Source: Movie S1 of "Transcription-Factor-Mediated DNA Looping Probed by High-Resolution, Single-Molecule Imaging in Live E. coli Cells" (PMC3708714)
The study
The authors label two sites on the E. coli chromosome with fluorescent DNA-binding proteins of different colours and measure the distance between them in live cells, to study DNA looping by the phage λ repressor CI.

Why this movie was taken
It shows the control strain λnull, which has no λ DNA between the sites; the centres of the two binding arrays (three tetO and three lacO sites) are 66 bp apart. Live cells on an agarose gel pad at about 25°C. TetR-EYFP binds the tetO sites and LacI-mCherry the lacO sites. Top left: EYFP. Top right: mCherry. Bottom, twice as large: overlay of EYFP (green) and mCherry (magenta), background-subtracted and filtered, on inverted brightfield; where both colours coincide they add towards white. Ten consecutive 100 ms frames (1 s in all) play in real time, and the sequence repeats 5 times, so jumps back to the start are not biological. Scale bar 2 µm in the overlay.

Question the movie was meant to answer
Where do the EYFP and mCherry spots lie relative to each other in this strain, and how does this change over time?

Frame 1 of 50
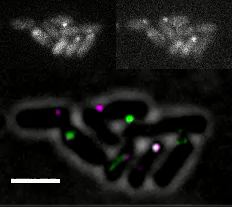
These *E. coli* cells sit packed in a small cluster, each carrying a chromosome tagged with three tetO and three lacO sites. TetR-EYFP and LacI-mCherry bind these sites and hold a few fluorophores at one place, while unbound or nonspecifically bound copies probably make up the haze filling each cell. In phage λ, CI bound at two distant operator regions can bridge them and loop out the intervening DNA, which should bring flanking markers closer. The λnull strain has no λ DNA to loop. Its arrays are 66 bp apart, roughly 22 nm of B-form DNA, so bound markers should overlap and their residual offset should largely reflect measurement error. The one-second sequence tests whether they stay together as the locus jiggles.

One lower cell shows the expected state, with TetR-EYFP and LacI-mCherry coinciding near its upper end. A neighbour on the left has a strong TetR-EYFP focus with only faint LacI-mCherry at its edge. Around the uppermost cell, a LacI-mCherry focus and a TetR-EYFP focus lie over 1 µm apart, far too distant to mark one locus. They probably mark different chromosome copies or cells, each with its partner array unoccupied, bleached or too dim. Elongated TetR-EYFP patches elsewhere may be unbound protein.

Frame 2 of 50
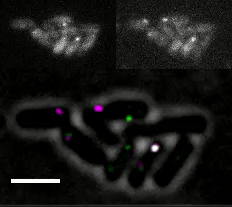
Over 100 ms, the tagged locus in the lower cell keeps its two markers together: TetR-EYFP and LacI-mCherry still coincide near the cell's upper end, and the pair shifts by only about 50 nm. That is what arrays 66 bp apart should do, since the short DNA between them forces both to move as one. The step itself could be chromosome jiggling or localization error.

The lone LacI-mCherry foci in the far-left cell and at the uppermost cell's boundary with its neighbour also stay nearly in place, as DNA-bound protein would. TetR-EYFP weakens in the uppermost cell and nearly vanishes from the left neighbour's focus, leaving two dim signals roughly 150 nm apart. With so few fluorophores, EYFP blinking or bleaching is the likely cause, though TetR unbinding is possible; signals this weak cannot show that the sites separated. The elongated TetR-EYFP patches break up or fade, supporting unbound protein, which can cross much of a cell in 100 ms, or background noise.

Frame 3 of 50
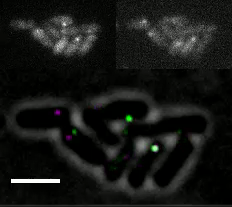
The tagged locus in the lower cell again keeps its two arrays together: TetR-EYFP and LacI-mCherry remain superimposed, moving about 30 nm or less, while LacI-mCherry dims by about 30%. The mCherry haze in most cells also falls by about 15%, so part of that dimming may be general; the rest, with no clear change in spacing, suits a small set of fluctuating fluorophores on one short piece of DNA.

At the uppermost cell's boundary with its neighbour, the bright LacI-mCherry focus disappears within one frame, in the raw signal too. Loss this abrupt suggests few emitters, perhaps one, bleaching or blinking; LacI release or movement out of focus is also possible. TetR-EYFP brightens again at its former position in the uppermost cell, making emission fluctuation likelier than unbinding for its earlier dimming.

In the left neighbour, LacI-mCherry barely moves but the weak TetR-EYFP signal now lies about 300 nm away. DNA only 22 nm long cannot stretch that far, so this signal is probably another TetR molecule or noise, not the partner array.

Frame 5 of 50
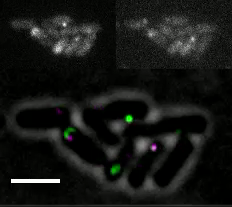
The tagged locus in the lower cell holds together for another 200 ms while its TetR-EYFP signal fades. LacI-mCherry increasingly dominates the pair, but the two remain superimposed and move only about 50 nm, so the EYFP loss probably reflects bleaching or blinking, or possibly TetR leaving a tetO site, not separation of the arrays.

The uppermost cell's TetR-EYFP focus stays compact and almost stationary, as expected for protein held on the chromosome, and its partner array remains dark. In the left neighbour, TetR-EYFP brightens into a broad arc at the cell's upper end, beside a LacI-mCherry focus that has barely moved. That breadth suggests mobile TetR molecules, perhaps overlapping any bound ones, so the offset there does not measure the distance between the arrays; filtering may exaggerate the arc.

Another broad TetR-EYFP patch strengthens near the lower end of an adjacent cell, without matching LacI-mCherry, and is probably also unbound or loosely DNA-associated protein. The far-left cell's LacI-mCherry focus dims roughly in place, consistent with bleaching or blinking.

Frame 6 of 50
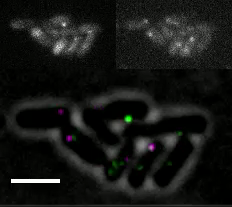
The tagged locus in the lower cell makes its largest step so far, roughly 90 nm in 100 ms, and TetR-EYFP and LacI-mCherry travel with it, still largely superimposed. A shared step larger than any remaining offset is what 66 bp of DNA predicts: the chromosome segment jiggles as a unit, with localization error added.

In the left neighbour, the TetR-EYFP arc collapses to a dim spot about 200 nm from a LacI-mCherry focus that moves only about 30 nm. In the adjacent cell, the broad TetR-EYFP patch breaks into dim fragments while the raw signal there stays bright. The protein has therefore probably redistributed rather than bleached, supporting mobile TetR in both cells.

The uppermost cell's TetR-EYFP focus hardly moves, consistent with chromosome binding. The far-left LacI-mCherry focus brightens slightly about 90 nm from its last position, so its earlier dimming was more likely blinking or noise than permanent bleaching.

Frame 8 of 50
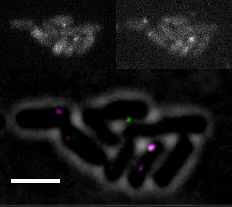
The tagged locus in the lower cell steps out and back: TetR-EYFP and LacI-mCherry shift together by roughly 60 nm, then return within 100 ms to within about 20 nm of where they were. They stay superimposed throughout, as 66 bp requires. A confined chromosome segment would move this way, though localization error contributes. LacI-mCherry ends about 25% brighter, so its earlier dimming was at least partly reversible, through blinking, focus changes or rebinding; the unfiltered TetR-EYFP hardly changes.

In the left neighbour, LacI-mCherry vanishes for one frame and returns dimly in place, favouring blinking on a persistent site. TetR-EYFP meanwhile appears about 300 nm from where LacI-mCherry was, then almost disappears, so it still does not behave like a bound partner. The uppermost cell's TetR-EYFP focus fades in place, consistent with bleaching.

Farther down the lower cell, faint TetR-EYFP is followed by LacI-mCherry about 130 nm away, then partial overlap of both. This might be a second chromosome copy, but it is close to background.

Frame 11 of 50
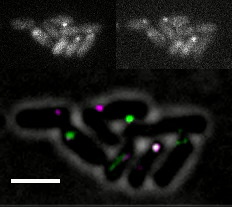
The final two exposures, the last 200 ms of the recording, complete the test in the lower cell. TetR-EYFP fringes one side of LacI-mCherry in the overlay, then the two coincide again. In the unfiltered signals the centres are only about 35 to 50 nm apart, then about 20 nm, so 66 bp (22 nm) plus localization error with few photons is enough. The locus ends roughly 170 nm from where it began, while the uppermost cell's TetR-EYFP focus ends within about 20 nm of its start, so stage drift is unlikely; the chromosome segment wandered as well as jiggled.

The left neighbour's foci go dark in both channels, then TetR-EYFP reappears near its upper end. Farther down the lower cell, faint TetR-EYFP returns near the possible second site, too dim to tell a second chromosome copy from a chance peak.

The bright foci now showing are the first exposure replayed, not rebinding. Compared with it, the cells' fluorescence ended dimmer overall, consistent with bleaching.

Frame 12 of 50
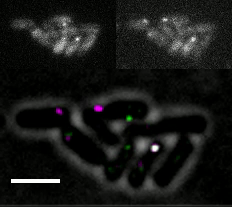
The cells undergo no new step here, because this is the second exposure replayed, so the locus in the lower cell repeats its known move of about 50 nm with TetR-EYFP and LacI-mCherry superimposed. The agreement is not independent evidence that the arrays stay together.

The replay does add one point. Farther down that cell, faint LacI-mCherry was present in the first exposure and is now joined by TetR-EYFP roughly 150 nm away, so the possible second site showed both markers early on. A second chromosome copy or chance peaks could explain the recurrence; signals this dim cannot give a reliable spacing, and 66 bp could not span that gap.

The bright lone LacI-mCherry focus lies where the uppermost cell meets its neighbour, so it may mark a locus in either cell, with its TetR-EYFP partner undetected.

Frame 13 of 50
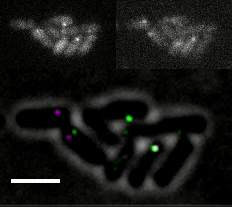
The cells take no new step, because this is the third exposure replayed: the lone LacI-mCherry focus at the boundary of the uppermost cell again goes dark within 100 ms, as a very few emitters bleaching or blinking would. In the lower cell, the arrays again stay together while LacI-mCherry dims. TetR-EYFP spreads slightly to one side of the pair, but by far less than a focus width, so photon noise could account for it and separation need not.

The replay weakens the case for a second chromosome copy in that cell. Both faint markers at the possible second site vanish together, whereas two fluorophore sets on bound arrays should usually blink independently. A focus change could dim both, but the bright pair nearby stays sharp, so chance background or mobile protein is at least as likely.

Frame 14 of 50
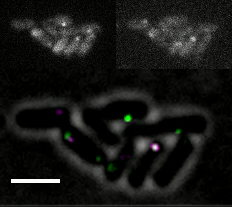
The cells repeat the fourth exposure, which my notes had passed over, and the lower cell's arrays remain one unit. TetR-EYFP dims while LacI-mCherry brightens, yet the two stay superimposed and shift together by roughly 35 nm. LacI-mCherry now fringes both sides of the shared centre, so its relative brightness, not separation of the arrays, explains the changed edge.

In the left neighbour, the gap narrows from about 300 to 150 nm, but this is not looping: λnull has no CI sites to bridge, and 66 bp cannot span either distance. TetR-EYFP appears on the other side of LacI-mCherry, about 300 nm from its last position, and a weaker TetR-EYFP spot appears near that cell's lower end. Mobile or transiently bound TetR, or noise, fits better than a partner array. LacI-mCherry itself makes a brief excursion of roughly 90 nm, although localization of so dim a focus is uncertain.

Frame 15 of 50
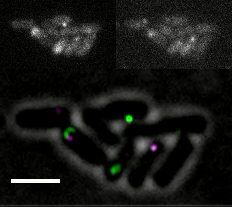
The cells are replaying the fifth exposure, which isolates a loss of TetR-EYFP emission in the lower cell within 100 ms. TetR-EYFP drops by about a quarter while LacI-mCherry stays bright, yet they remain superimposed and shift by only about 50 nm, so fewer emitting EYFPs explain the change better than separation of the arrays. The slight TetR-EYFP recovery by the last exposure hints that permanent bleaching is not the whole cause.

In the left neighbour, the TetR-EYFP arc grows from a spot already present: one limb lies within about 70 nm of it, and new signal extends toward the cell's upper end. That limb and LacI-mCherry move a similar amount in the same direction, still roughly 200 nm apart. Some TetR there may therefore have been held briefly, with mobile molecules joining it, but one shared step is weak evidence and 66 bp cannot span the gap. The weaker TetR-EYFP spot near that cell's lower end vanishes, supporting transient protein or noise.

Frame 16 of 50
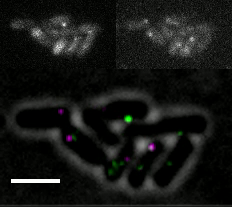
The cells replay the sixth exposure, in which the lower cell's arrays again make their shared step of roughly 90 nm. TetR-EYFP now fringes one side of LacI-mCherry in the overlay, but in the unfiltered signals their centres are only about 20 nm apart. Both moved the same way and the offset is far smaller than the step, so one moving DNA segment plus localization error fits better than separation.

The left neighbour undercuts my frame 15 suggestion that some TetR there was briefly held. The remaining TetR-EYFP spot lies on the opposite side of LacI-mCherry, roughly 300 nm from the arc's nearer limb, while LacI-mCherry brightens almost in place. Raw EYFP stays bright but spreads along the cell, so mobile TetR is likelier.

In the lower cell, raw EYFP also forms a streak along the cell's length. The faint TetR-EYFP reappearing at the possible second site, with at most a trace of LacI-mCherry, may therefore be a chance peak in unbound protein, further weakening the second-copy reading.

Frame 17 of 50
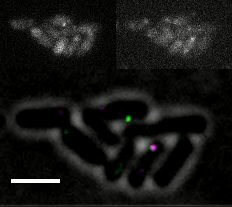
The cells replay the seventh exposure, in which the lower cell's arrays again move as one: TetR-EYFP and LacI-mCherry shift together by about 60 nm. TetR-EYFP changes little in the unfiltered signal and leaves a faint fringe on the same side as before in the overlay; the centres are about 20 to 30 nm apart, so localization error remains sufficient.

Farther down that cell, TetR-EYFP is replaced by LacI-mCherry over 100 nm away. Raw mCherry now forms a streak along the cell, as raw EYFP did one exposure earlier, so chance peaks in unbound LacI and TetR could explain both signals without a second chromosome copy.

In the left neighbour, LacI-mCherry goes dark, with only diffuse raw signal left, before its known return in place. In the rightmost lower cell, two weak TetR-EYFP spots almost vanish, as transient protein or noise would, while the uppermost cell's focus dims without moving, like bound TetR.

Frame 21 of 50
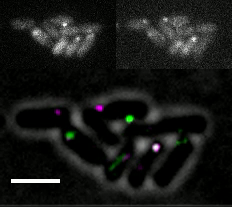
The cells replay the last three exposures, then the recording restarts, so the sudden brightening is not new binding. In the lower cell the two arrays stay together to the end. TetR-EYFP again fringes one side of LacI-mCherry in the overlay, then the two coincide as LacI-mCherry dims by about a fifth, changing the balance of emission rather than the spacing. The fringe favours the same side in several exposures, but in the unfiltered signals the centres stay within about 50 nm, typically near 20 nm, and their offset averages out to roughly 10 nm. Localization error therefore remains sufficient, with the fringe probably exaggerated by filtering, and no fixed channel misalignment is evident.

The possible second site goes dark in both channels before faint TetR-EYFP returns, still poor evidence for another chromosome copy. The far-left cell's LacI-mCherry rebrightens and persists within about 100 nm, as bound repressor would. A faint LacI-mCherry spot roughly 400 nm from the uppermost cell's TetR-EYFP focus lasts one exposure and is too distant to be its 66-bp partner.

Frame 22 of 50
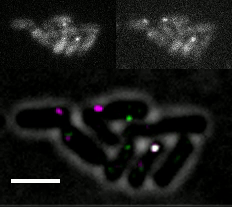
The cells are replaying the second exposure, so this third pass adds detail rather than new data. In the lower cell, TetR-EYFP brightens relative to LacI-mCherry and evens out the overlap, while the arrays shift together by only about 50 nm. The far-left cell's LacI-mCherry moves a similar distance the opposite way, so stage drift cannot explain both shifts; chromosome jiggling or localization error can.

The possible second site looks weaker still: its LacI-mCherry shifts about 100 nm, and TetR-EYFP appears nearer the position it left, unlike the bright pair.

In the left neighbour, LacI-mCherry stays put as TetR-EYFP dims. The markers were already over 100 nm apart when TetR-EYFP was bright, so dimness alone, as I implied at frame 2, does not explain that gap. Added mobile TetR might.

The adjacent cell's TetR-EYFP streak, about 0.8 µm long, breaks up. In other work, mobile LacI, mostly scanning nonspecific DNA, diffuses at about 0.4 µm² per second [PMC5390046], or roughly 400 nm in 100 ms, enough to blur this way if TetR behaves similarly.

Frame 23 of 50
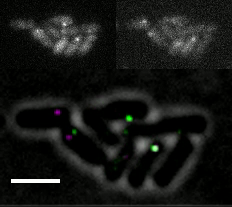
The cells are replaying the third exposure, in which LacI-mCherry foci dim unequally while the lower cell's arrays stay together. The lone LacI-mCherry focus by the uppermost cell goes dark, and those in the lower and far-left cells weaken. The mCherry haze also falls by about 15% in most cells, so a general dip may contribute to the weakening, but it cannot extinguish a bright focus, and the left neighbour's LacI-mCherry does not dim. The uppermost cell's TetR-EYFP stays sharp and still, arguing against general defocus. Bleaching or blinking of a few mCherrys remains the best explanation for the lost focus, although LacI release is possible.

In the lower cell, the shared focus moves by 30 nm or less, and TetR-EYFP dominates because LacI-mCherry fades.

In the left neighbour, a broad TetR-EYFP streak gives way to a compact spot about 250 nm away, while LacI-mCherry shifts only about 40 nm. Unequal steps are not expected of arrays joined by 66 bp. The new spot could be another TetR molecule that is briefly bound, or noise; compactness alone does not make it the partner.

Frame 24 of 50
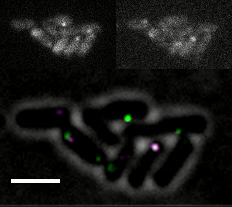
The cells are replaying the fourth exposure, and the lower cell's arrays still behave as one DNA segment: they shift together by roughly 35 nm as TetR-EYFP dims and LacI-mCherry brightens. Over the same 100 ms, the far-left cell's LacI-mCherry dims, so the foci fluctuate independently, as small sets of emitters would.

In the left neighbour, the two signals move in clearly different directions, TetR-EYFP by about 300 nm and LacI-mCherry by about 90 nm. The compact TetR-EYFP spot that I suggested at frame 23 might be briefly bound therefore did not stay there beyond one exposure, which favours mobile TetR or noise.

The cell on the right offers a better candidate for held protein. At its border with the rightmost lower cell, a faint TetR-EYFP spot brightens, in the raw signal too, within about 60 nm of its previous position. It may be TetR on a tetO array whose LacI-mCherry partner is undetected, but two exposures cannot exclude transient nonspecific binding.

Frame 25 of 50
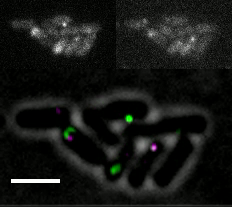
The cells are replaying the fifth exposure, and the lower cell's arrays remain one unit as TetR-EYFP emission drops: the shared focus shifts only about 50 nm. LacI-mCherry now extends beyond TetR-EYFP toward that cell's upper end, by less than a focus width, and the unfiltered centres are under 20 nm apart, so photon noise fits better than stretching of 66 bp.

The faint TetR-EYFP spot in the cell on the right nearly disappears without moving. Fading in place suits a few held TetR molecules bleaching, blinking or unbinding, but it was never bright enough to exclude noise.

TetR-EYFP meanwhile strengthens in the left neighbour and the adjacent cell, so a field-wide fall in excitation cannot explain the losses. The adjacent cell's patch is roughly 450 nm long, clearly broader than the uppermost cell's nearly stationary focus. It therefore probably contains mobile TetR or several molecules at different places; unresolved sister loci are possible, though no LacI-mCherry partner appears there.

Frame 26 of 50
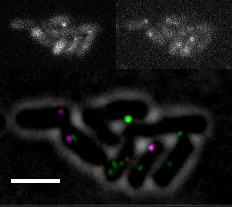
The cells are replaying the sixth exposure, and the lower cell's arrays again make their shared step of 80 to 90 nm with TetR-EYFP and LacI-mCherry overlapping. The far-left cell's LacI-mCherry shifts about 100 nm in nearly the opposite direction while the uppermost cell's TetR-EYFP moves only about 30 nm, so stage drift cannot produce the step. Chromosome jiggling plus localization error can.

The faint TetR-EYFP in the cell on the right returns about 100 nm from where it faded. Blinking of held TetR could do this, but a new spot appears in the rightmost lower cell as raw EYFP there forms a streak, so chance peaks in mobile TetR are at least as likely.

In the adjacent cell, a faint LacI-mCherry spot brightens but shifts nearly 200 nm. The nearest fragment of the broken TetR-EYFP patch lies almost 300 nm away, too far for a 66-bp partner, so both are probably mobile protein or noise.

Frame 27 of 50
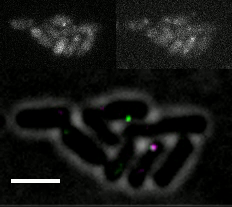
The cells are replaying the seventh exposure, and the lower cell's arrays again move as one, shifting about 60 nm with TetR-EYFP and LacI-mCherry overlapping. Raw EYFP there was a streak running from the locus and now dips beside it, as expected when bound TetR stands out again from mobile copies. Mobile TetR may therefore have biased the small offset at frame 26.

In the adjacent cell, the LacI-mCherry spot vanishes and the TetR-EYFP fragments shrink to a faint streak, though raw EYFP stays bright, supporting mobile protein or noise. In the left neighbour, LacI-mCherry goes dark.

Where the uppermost cell meets its neighbour, a faint LacI-mCherry spot shows roughly 150 nm from where the lost focus was, over 1 µm from TetR-EYFP. Part of that focus may have recovered by blinking on a locus that moved, but the gap and a signal close to background make mobile LacI or noise as likely.

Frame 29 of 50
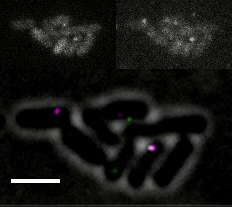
The cells are replaying the eighth and ninth exposures. In the lower cell, the shared locus steps back about 65 nm, then shifts only about 20 nm, which is within localization error. TetR-EYFP and LacI-mCherry overlap in both, with TetR-EYFP fringing the same side in the overlay. In the unfiltered signals the centres are about 10 to 15 nm apart, then 35 to 50 nm, with no consistent side, so random error on 66 bp is enough and no stretching is needed.

The far-left cell's LacI-mCherry brightens while shifting twice in one direction, about 140 nm in total. Its second shift, about 50 nm, comes while the lower locus stays almost put, so drift cannot explain it. Chromosome motion or localization error on its dim starting signal can.

At the possible second site, both markers overlap in a streak along the cell for one exposure, then vanish together while the bright pair persists. That brief overlap better fits mobile protein or noise than a stably occupied locus. The uppermost cell's TetR-EYFP dims nearly in place, consistent with bleaching.

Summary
TetR-EYFP and LacI-mCherry bind neighbouring arrays on the *E. coli* chromosome. λnull has no λ DNA for CI to loop, and 66 bp of DNA (about 22 nm) holds the arrays together. The recording lasts only 1 s; everything after frame 10 is replay.

In one lower cell, both markers overlapped from 0 to 1 s as their relative brightness changed. The shared focus stepped roughly 10–90 nm per 100 ms and ended about 170 nm from its start. The uppermost cell's TetR-EYFP stayed nearly still, so stage drift is not the cause; chromosome motion plus localization error probably is.

A lone LacI-mCherry focus at the uppermost cell's boundary with its neighbour went dark at about 0.2 s, and the uppermost cell's TetR-EYFP faded after about 0.6 s, consistent with bleaching or blinking of few emitters. The haze also dimmed over the second, by about a quarter for EYFP and over a third for mCherry, as general bleaching would. In the left neighbour and adjacent cell, broad TetR-EYFP signals came and went (strong at about 0.4 s), probably mobile repressor.

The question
In the one cell with a clear, persistent pair, the spots coincide within error and move together. In the unfiltered signals their centres lie about 10–50 nm apart, typically near 20 nm, with no consistent side, so 66 bp plus localization error is enough. The fringe of TetR-EYFP to one side in frames 6–9 of the overlay is larger, up to about 75 nm, probably exaggerated by filtering and display. In the λΔOL movie (Movie S2), one comparable pair lies about 20–100 nm apart, typically near 50 nm, so a wider separation would have been detectable.

The movie answers the question partly: clearly for this locus (frames 1–10), but not for the other cells, whose foci lack a convincing partner. One pair over 1 s cannot give the strain's distance distribution, and the replays add no independent data.

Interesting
1. The lower cell's locus wandered up to about 180 nm, while the uppermost cell's TetR-EYFP stayed within about 60 nm. Locus mobility may differ between cells or positions; in other work it depends on chromosomal coordinate and subcellular location [PMC6200837]. Confidence is low: there are only two foci, and bound TetR at the second is inferred. Longer tracking of many loci, with fixed cells as a control, would test this.

2. Several foci lack a partner, such as the far-left cell's LacI-mCherry and the uppermost cell's TetR-EYFP. The absence is clear; its cause is not. The partner array may be empty or carry dark, immature or bleached fluorophores. Brighter labels, longer arrays and inducers (IPTG or anhydrotetracycline) could separate these causes.

3. TetR-EYFP patches recur near one end of the left neighbour and of the adjacent cell. Mobile TetR may be enriched there, scanning DNA or sitting outside the nucleoid; mobile LacI follows the nucleoid [PMC5390046], which favours scanning if TetR is similar. I am moderately confident that it is mobile but unsure why it gathers there. Faster single-molecule tracking with a nucleoid stain, in cells with and without tetO, would test this.

